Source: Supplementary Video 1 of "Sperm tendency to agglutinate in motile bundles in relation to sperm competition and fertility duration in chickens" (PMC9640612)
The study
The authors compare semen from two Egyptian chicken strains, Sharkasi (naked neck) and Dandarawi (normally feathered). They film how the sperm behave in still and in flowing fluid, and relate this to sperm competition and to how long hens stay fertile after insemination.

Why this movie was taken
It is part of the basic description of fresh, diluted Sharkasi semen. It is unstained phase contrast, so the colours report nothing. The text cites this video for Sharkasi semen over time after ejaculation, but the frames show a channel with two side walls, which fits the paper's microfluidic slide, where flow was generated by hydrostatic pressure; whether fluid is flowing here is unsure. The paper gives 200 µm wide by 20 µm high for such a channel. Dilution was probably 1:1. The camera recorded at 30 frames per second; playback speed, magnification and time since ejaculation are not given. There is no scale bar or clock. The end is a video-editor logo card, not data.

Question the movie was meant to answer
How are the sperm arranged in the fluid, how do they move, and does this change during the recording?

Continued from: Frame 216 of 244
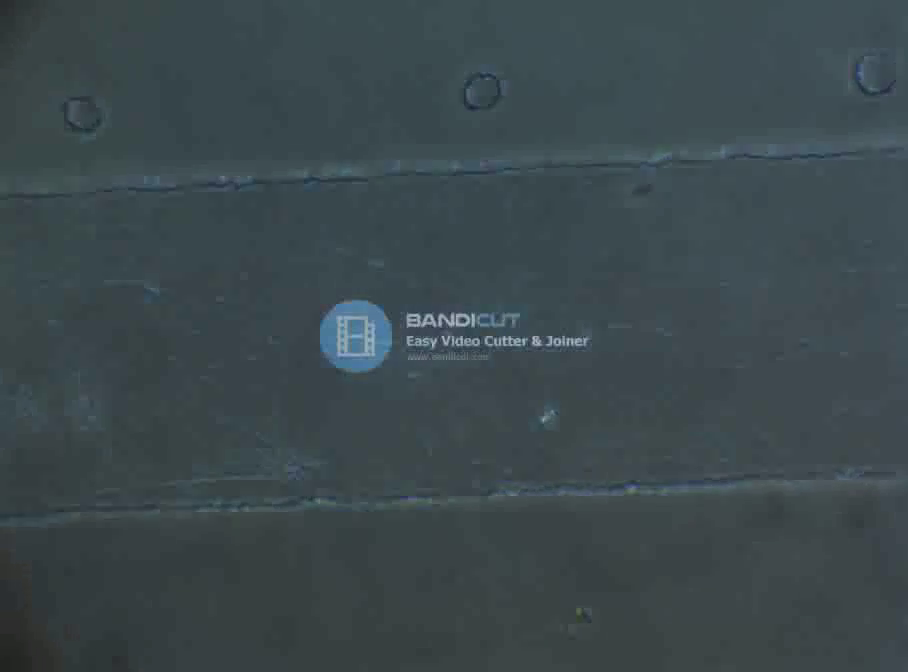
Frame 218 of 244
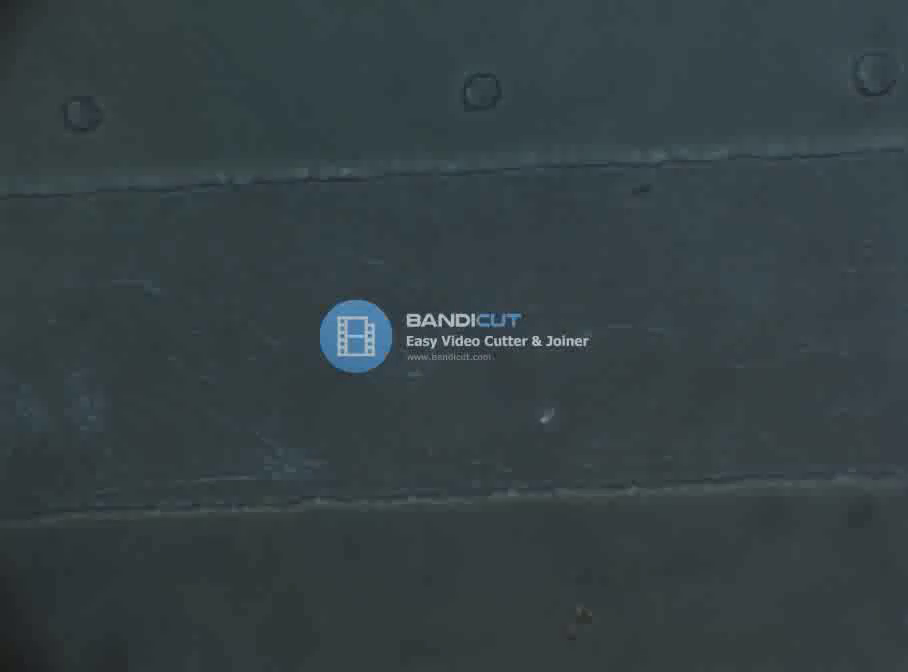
The sperm give no new evidence here, because the held last image is still fading into the editor's logo. The anchored clump, the thread trailing beside the lower wall and the stuck bright particle keep their places, so neither the current nor flagellar beating can be judged.

Some fine threads in mid-channel vanish while a few others look slightly crisper, and the oblique line above the clump seems a little longer again. These changes appear abruptly and in place as the whole image is re-encoded, with the channel walls altering at the same moment, so they do not show sperm detaching, bending or being caught. That line is the clump's own trailing thread, and it has now lengthened, shortened and lengthened again without any live footage behind it, so it cannot settle whether the long strand was held. The conclusions from the live footage stand.

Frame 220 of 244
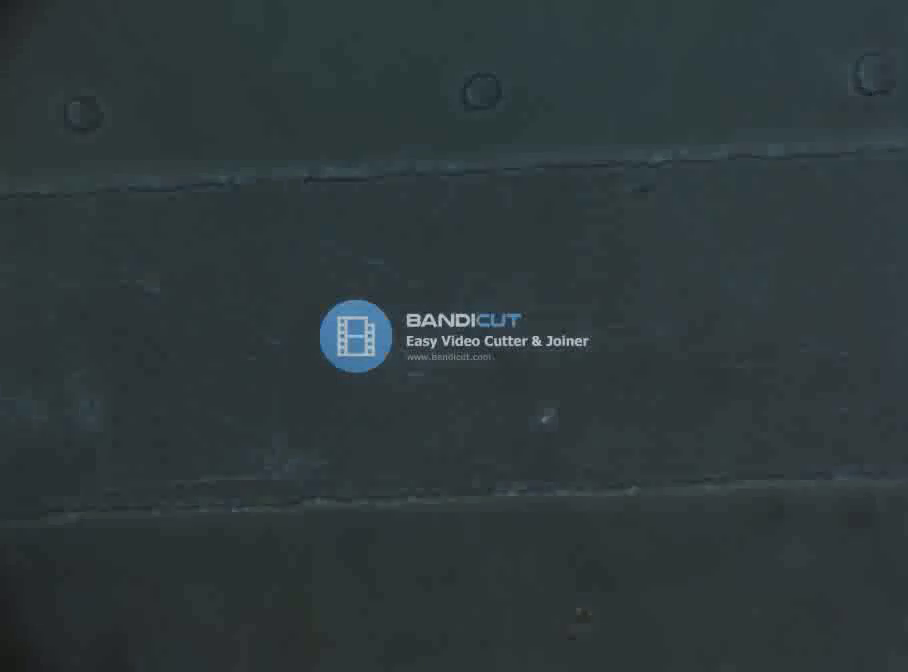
The sperm give no new evidence here, because the held last image keeps fading into the editor's logo. The anchored clump, the thread trailing beside the lower wall and the stuck bright particle hold their places as they dim, so neither the current nor flagellar beating can be judged.

The oblique trailing thread above the clump has now all but gone, and the adhering patches farther downstream have blurred, but both fade where they lie, along with the channel walls. Sperm washed off a surface would be carried downstream, and nothing moves that way, so this is loss of image rather than detachment. Whether the clump held the long strand will therefore stay unresolved, and the conclusions from the live footage stand.

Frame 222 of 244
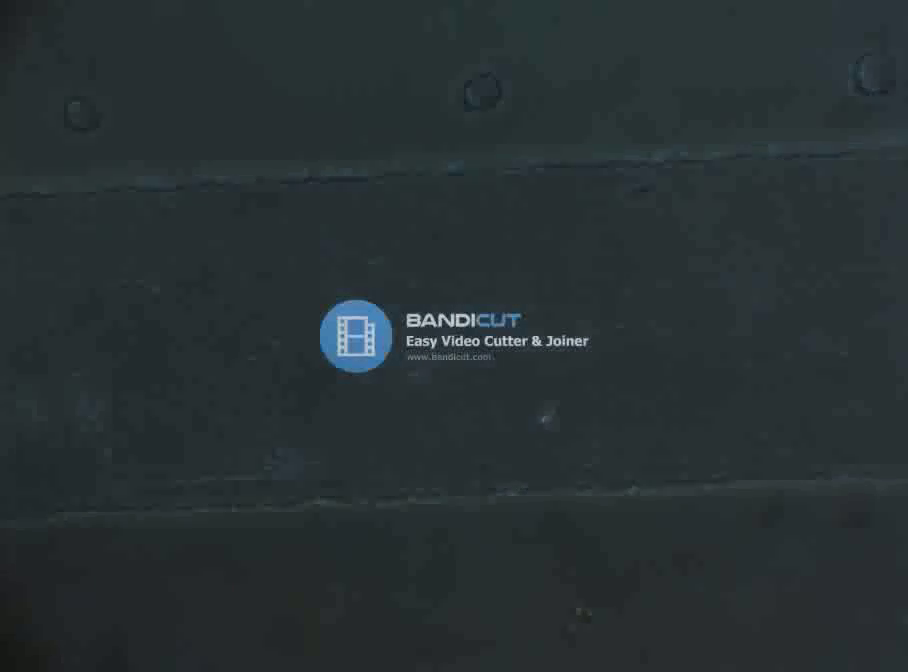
The sperm give no new evidence here, because the held last image goes on fading into the editor's logo. The anchored clump, the thread trailing beside the lower wall and the bright particle stay where they were as they dim, so neither the current nor flagellar beating can be judged.

Most of the remaining mid-channel threads are now lost, and they vanish in place while the channel walls weaken with them, so this is not sperm being carried off or ceasing to beat. No strand can be made out at the clump any more, which leaves the possible capture unresolved. The conclusions from the live footage stand.

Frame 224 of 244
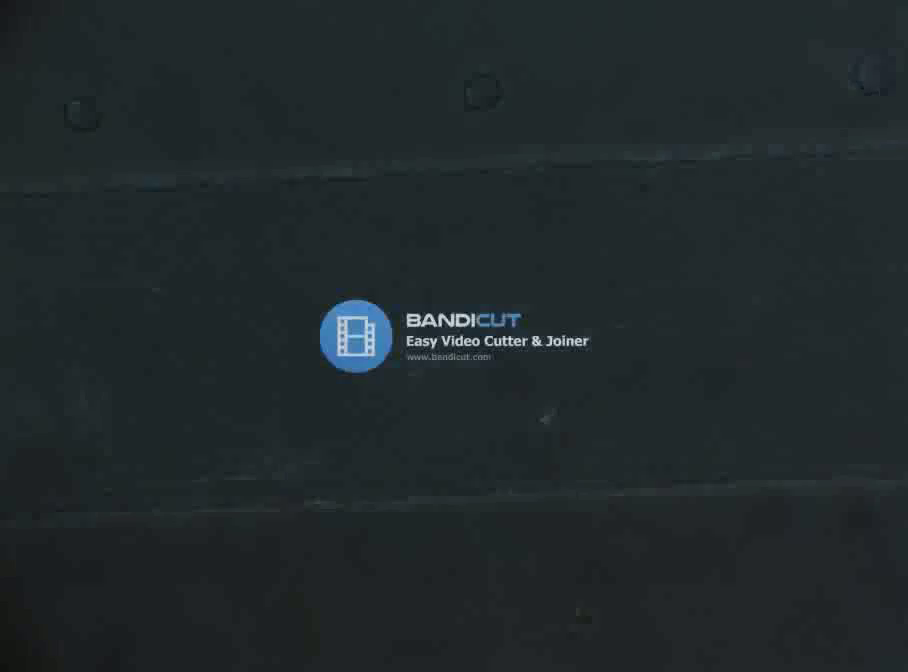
The sperm give no new evidence here, because the held last image has almost finished fading into the editor's logo. Individual sperm can no longer be told apart in mid-channel, and only faint traces of the anchored clump, the thread beside the lower wall and the bright particle remain, all in their former places. None of these is a check on flow, since all three were stuck to a surface in the live footage. A mid-channel particle that had been drifting is a better one: its last trace is still where the image froze, which confirms that neither flow nor flagellar beating can be judged.

The clump and the adhering patches farther downstream weaken together with the channel walls, so their loss is not detachment or dispersal. The conclusions from the live footage stand, and the possible capture at the clump stays unresolved.

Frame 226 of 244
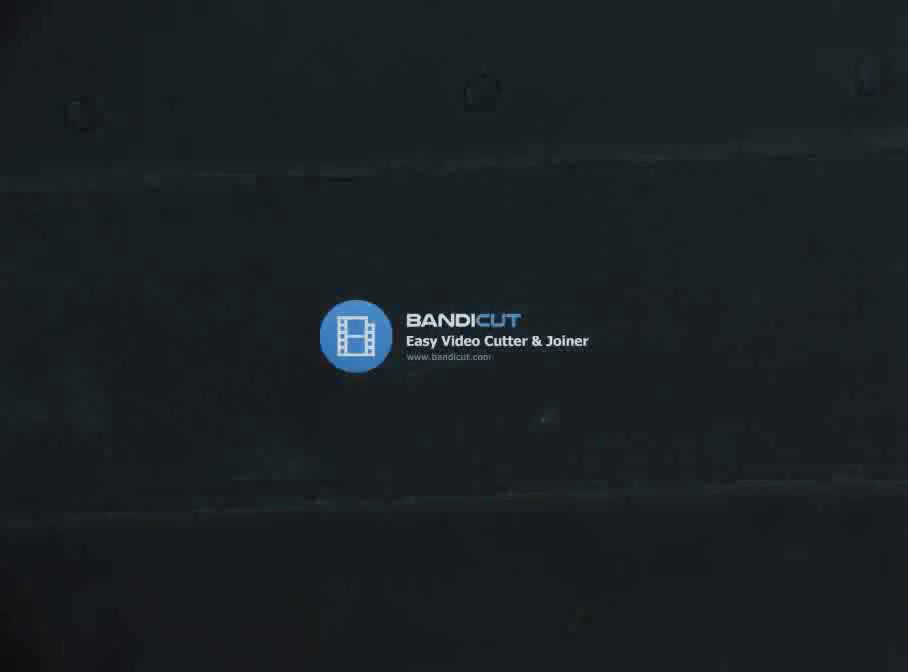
The sperm give no new evidence here, because the held last image is now almost lost in the fade to the editor's logo. No individual sperm can be made out. The bright particle shrinks to a faint speck in its old place, and only smudges remain where the thread beside the lower wall and the adhering patches farther downstream had been. All of them dim in place along with the channel walls, so this is not sperm detaching, dispersing or dying, and neither flow nor flagellar beating can be judged.

The conclusions from the live footage stand, and the possible capture of a strand at the anchored clump stays unresolved.

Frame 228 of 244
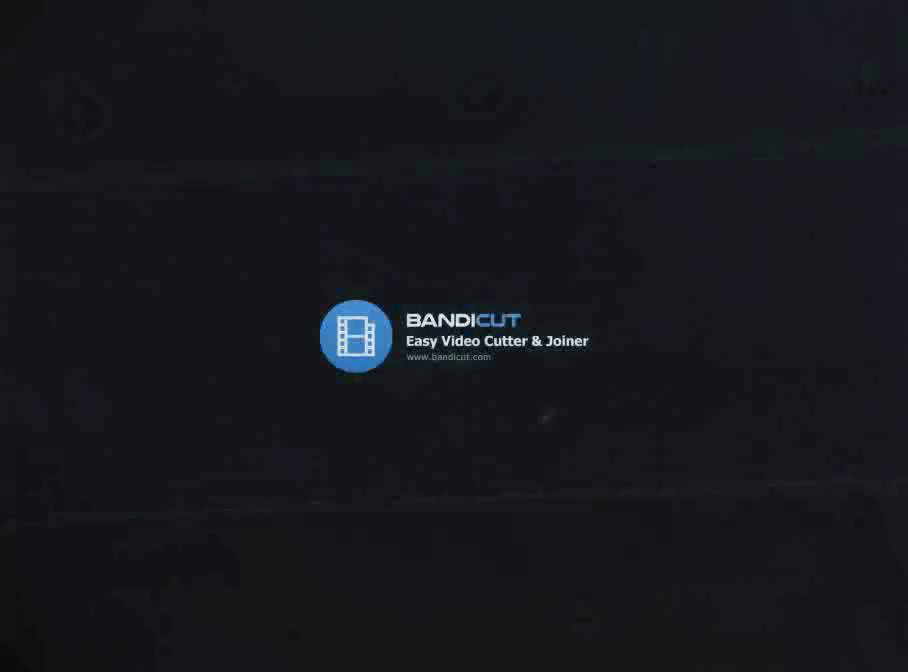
The sperm give no new evidence here, because the held last image has all but disappeared into the editor's logo card. No sperm, clump or adhering patch can be recognised any longer. Only a trace of the bright particle, still in its old place, and faint outlines of the channel walls remain. The walls and the sperm fade together, so this loss says nothing about detachment, dispersal or death, and neither flow nor flagellar beating can be judged.

The conclusions from the live footage stand: most sperm were carried downstream, some within long threads that were probably bundles, a few curved ones stayed tethered and changed shape, and one wall-side particle went upstream for a time. The possible capture of a strand at the anchored clump stays unresolved.

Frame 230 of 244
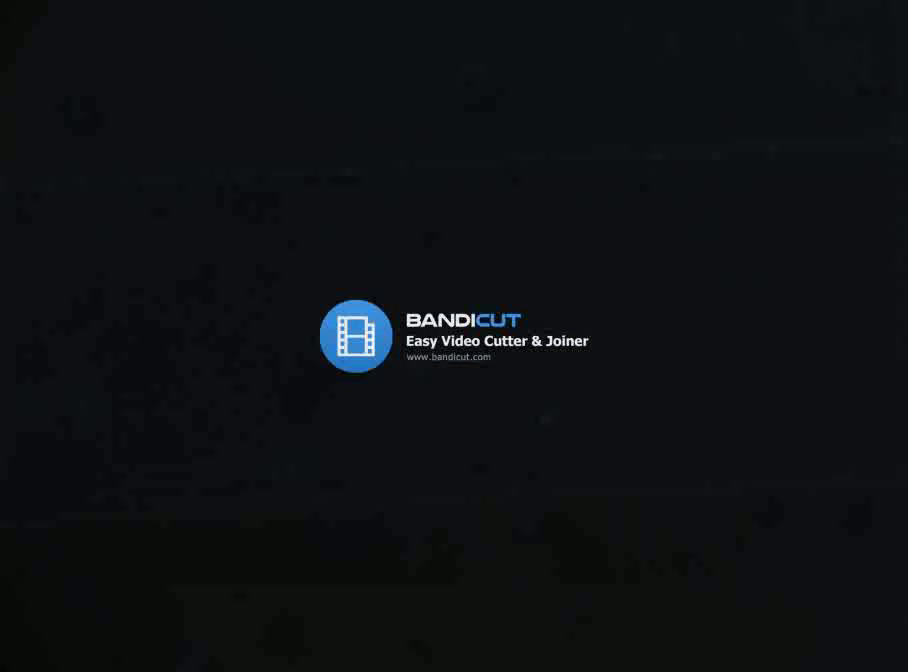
The sperm give no evidence here, because the editor's logo card has now almost completely replaced the held last image. No sperm, clump or adhering patch can be recognised. The bright particle is reduced to a barely visible speck in its old place and the channel walls to broken traces, while the dark mottling that appears downstream is re-compression of a nearly black picture, not sperm gathering there. Neither flow nor flagellar beating can be judged.

The conclusions from the live footage stand, and the possible capture of a strand at the anchored clump stays unresolved.

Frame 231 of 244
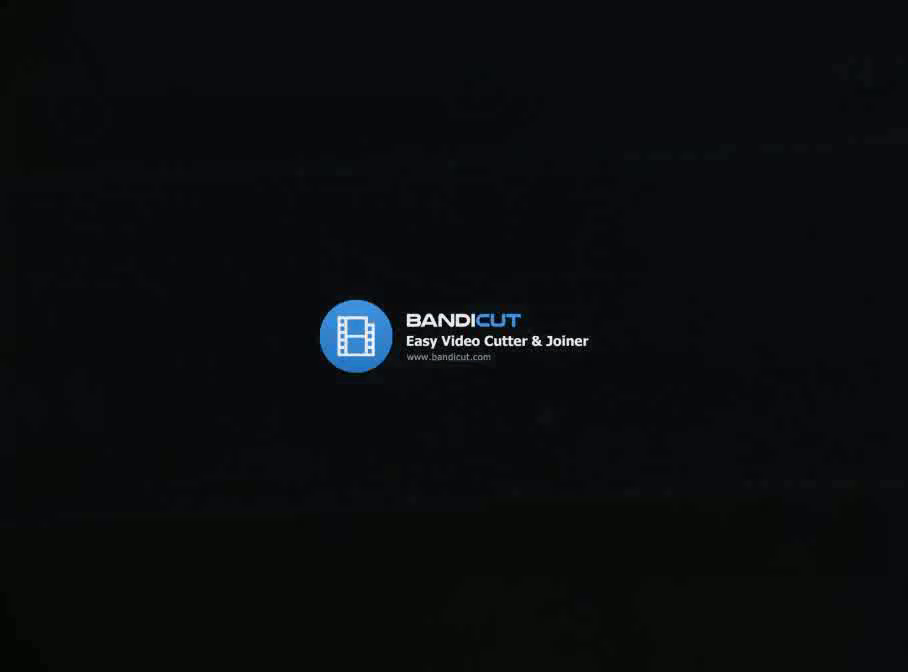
The sperm give no evidence here, because only the editor's logo card and the last residue of the held image remain. No sperm, clump or adhering patch can be recognised, and the bright particle and channel walls persist only as the faintest traces in their old places. The dark mottling seen downstream one frame ago has already smoothed away, far too abruptly for cells to have dispersed, which supports reading it as re-compression rather than sperm gathering. Neither flow nor flagellar beating can be judged.

The conclusions from the live footage stand, and the possible capture of a strand at the anchored clump stays unresolved.

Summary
Rooster sperm here are flexible threads moved by both their own flagella and the current. Live footage covers frames 1 to 193, or 6.4 s if played at 30 frames per second; the rest is a held image and a fade. Sperm and loose particles drift downstream from the start, at roughly 150–230 µm/s in mid-channel (200 µm channel and real-time playback assumed) and more slowly beside the walls. Longer threads, some about 200 µm, pass along the channel (frames 59–175); they move as unbroken lines and are probably loose bundles. A few curved sperm stay on fixed spots within about a micrometre while changing shape, so they are probably tethered and beating (frames 88–193). Filamentous clumps, probably adhering sperm, stay attached throughout. Beside the lower wall, one small particle travels about 110 µm upstream (frames 113–168) before drifting back. Near the end, a long strand slows and meets a thread trailing from the lower-wall clump (frames 175–193).

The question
The movie answers this partly. Sperm are arranged as separate threads, longer probable bundles and surface-attached clumps (frames 88, 117, 146). Most travel with the current (frames 1–193). A few stay fixed and bend, which shows position-holding but more likely by attachment than by swimming (frames 117, 175). The upstream-moving particle is the best sign of active swimming against flow, although the sperm responsible is not resolved (frames 117–168). Long threads become more conspicuous by frame 146, but the first 67 frames are heavily compressed, so no trend in arrangement or motility is established. No new free-moving group is seen to form; threads that may be bundles arrive already made. The clip is too short, and time since ejaculation unknown, to show change after ejaculation.

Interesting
First, a particle beside the wall went upstream at about 60 µm/s on average while threads around it drifted down. A sperm may have towed it through the slow fluid near the wall, which could help sperm stay in the hen's tract; single Sharkasi sperm swim at a similar speed and often turn against flow (PMC9338266). Confidence is moderate, because the track is faint for a few frames. Higher magnification, and the same flow with immotile sperm, would test it.

Second, some threads are about twice one sperm's roughly 90 µm length and keep together for tens of frames. Sharkasi sperm are known to agglutinate into motile thread-like bundles (PMC9338266), so bundling is likely; overlap or mucus strands are possible. DNA and membrane staining with high-speed imaging would count heads and show whether neighbours stay joined.

Third, the lower-wall clump may grow by catching strands: one thread came to lie against it and another met its trailing thread in the last live frames. Confidence is low, because the footage ends there. Recordings of minutes around live and immobilised clumps would show whether strands stay, and whether beating is needed to catch them.

